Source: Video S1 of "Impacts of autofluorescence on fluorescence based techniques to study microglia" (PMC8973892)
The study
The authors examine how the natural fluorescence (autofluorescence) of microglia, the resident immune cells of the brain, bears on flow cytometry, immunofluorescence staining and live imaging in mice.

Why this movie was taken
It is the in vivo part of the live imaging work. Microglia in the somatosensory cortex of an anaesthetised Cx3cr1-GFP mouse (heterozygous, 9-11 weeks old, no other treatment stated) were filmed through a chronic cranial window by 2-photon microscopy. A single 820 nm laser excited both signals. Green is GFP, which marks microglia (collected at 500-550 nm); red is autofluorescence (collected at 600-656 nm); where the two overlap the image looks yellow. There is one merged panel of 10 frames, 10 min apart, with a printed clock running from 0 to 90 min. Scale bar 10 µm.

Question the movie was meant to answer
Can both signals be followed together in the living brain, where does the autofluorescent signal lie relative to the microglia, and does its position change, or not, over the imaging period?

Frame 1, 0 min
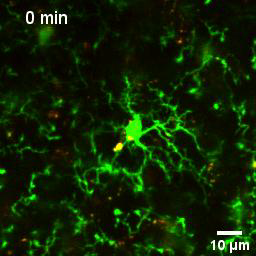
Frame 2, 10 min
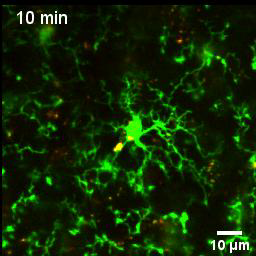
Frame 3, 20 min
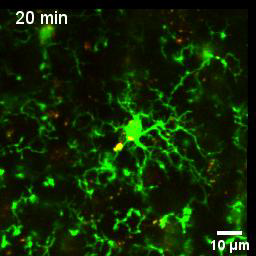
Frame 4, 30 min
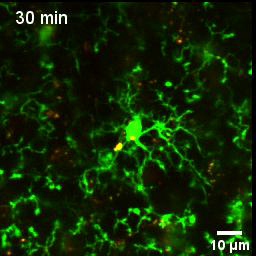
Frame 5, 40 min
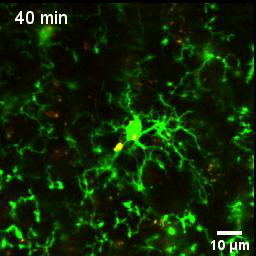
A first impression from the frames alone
A distal process tip stays anchored for 90 min while short filaments keep forming from it. Frames: in the close-up, the bend at the end of this process lies in nearly the same place in all ten frames, although its shape keeps changing (a bulb at 10 min, paired strands meeting at a bright tip at 40, a dim end at 50-60, side branches at 70-80, a triangular loop at 90). The neighbouring strand shortens over the same period. Knowledge: most distal tips of surveying microglia turn over within minutes, but long-lived contacts with neuronal somata and with vessels are known. Inference: the endpoint may be a held contact on a neuron or vessel, used as a base for local sampling. The notes stressed the changing shape and missed the constant position.

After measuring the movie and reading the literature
Far bend of microglial branch stays put
In all ten frames over 90 minutes, one bright bend about 40 µm from a microglial cell body in a living mouse brain is found within about half a micrometre of the same place, which few green spots that far out do, but it looks more like a lasting bend or branch point than a free tip, and whether it holds on to anything was not testable.

What cannot be tested comes first. No neuron or vessel is labelled, there is no 3D data and frames are 10 min apart, so a held contact, and filaments growing from it, are untested. There is one bend, in one cell, in one movie.

What is seen: a thin branch of the central microglial cell curves beside a large dark space and bends about 40 µm from the cell body. The bend's green peak stays within about one pixel (0.4 µm) in 10 of 10 frames over 90 min, in frames that are aligned to within a pixel. Its colour is that of a process, not of an autofluorescent granule.

Is this unusual here? Near the soma, fixed green maxima are common: 6-8 of 21-34 at 25-50 px. Beyond 75 px only 2 of 21-29 are fixed in all frames, and the bend is one of them. Random shifts give none. These maxima include neighbouring cells, so this is not a comparison of true tips; the automatic tip finder was too noisy for that.

Is it a tip? Probably not. A free skeleton end lies there in 4 of 10 frames. Signal to the left stands above background in 9 of 10 frames, though the left path has weak points in about half of them. A strand on the right is clear only in the last three frames. The bend is cut by a compression block edge; the block changes at every step, so the persistence is not a frozen block, but shape to the right is unreliable. The neighbouring strand retreats by roughly 3-4 µm.

My reading is a lasting bend or branch point with fine strands changing around it (55%). Against it, such lasting points are rare this far out. A held contact is the main rival (30%). Somatic contacts are reviewed as lasting up to an hour, spine contacts about four minutes. The bend, however, lies a little outside the darkest zone, nothing marks a body at it in red, and one study calls vessel contacts by processes transient.

The paper discusses only granules in this cell. Fig. 5F shows the same cell in a crop that appears to leave out the bend, with times labelled 10-100 min. Fig. 4 and the supplement do not show it. The fixed position is real and unreported here; it is one more example of a known kind, and its cause is open.

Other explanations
1. Held contact on a neuron, vessel or other unlabelled structure (about 30%). For: 10/10 frames, rare at this distance (2 of 21-29); neuronal somatic contacts are reviewed as lasting tens of minutes up to 1 h. Against: no target label and no 3D data; the bend lies several px outside the darkest zone (mean green at row 202 rises before it); nothing in red at the bend, a faint red disc lies near the opposite knob. Tests needed and not possible here: target label, 3D stack, faster frames. 
2. Crossing or contact of branches, or stacked branches in one projection (about 10%). For: neighbours' strands approach from lower left and right; the passages read do not say whether this movie is a plane or a projection. Against: the parent strand reaches the same point in every frame (contrast at least 2.1 above it in 10/10). 
3. Autofluorescent granule seen in green (about 2%). Against: R/G 0.22, like processes (0.18-0.32), granule 0.75. 
4. Compression or alignment artefact (about 3% for the persistence). For: cut at x=208. Against: all 9 frame-to-frame changes in that block, y not on a block edge. Shape to the right stays unreliable.

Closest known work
Nearest: PMC7840491 (opened; review describing Cserep 2020): cortical microglial contacts with neuronal somata last tens of minutes and up to 1 h, longer than dendritic or synaptic contacts. Same: a long-held cortical process site. Differs: neurons were labelled there. What is left as new: one distal site seen in all ten frames of 90 min, with no target known. 
PMC7982483 (opened; review): large processes and filopodia have separately reported speeds; processes touched presumed neuronal bodies and vessels. Differs: no dwell time for a distal node in the passages read. 
PMC6513965 (opened): isoflurane reduces loss of primary processes over 30 min in cortex. Differs: population turnover. 
PMC9586953 (opened): spine contacts average 4.38 min. Differs: far shorter. 
PMC8421455 (opened): vessel contact by stable somata; processes called transient, which speaks against a vessel-held end. 
PMC12782555 (opened): hours-long contacts, by cell bodies of reactive microglia in prion-infected slices. 
Cserep 2020 itself was not found in the search, so its numbers are second-hand.

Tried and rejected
Phase correlation gave no shift but may lock on fixed overlay or grid; replaced by template matching. Whole-arbor skeleton endpoints were noisy (even the bright knob had none nearby), so dwell times of all true tips could not be compared; local maxima were used instead. Bend persistence is threshold-dependent: 8/10 at threshold 60, 10/10 at 38, because it is dim at 0 and 30 min. My first comparison, 15 of 73 sites held, mixed near and far sites; split by distance it is 2 of 21-29 beyond 75 px, which makes the bend less ordinary than I first said. Frozen-block and granule explanations rejected.

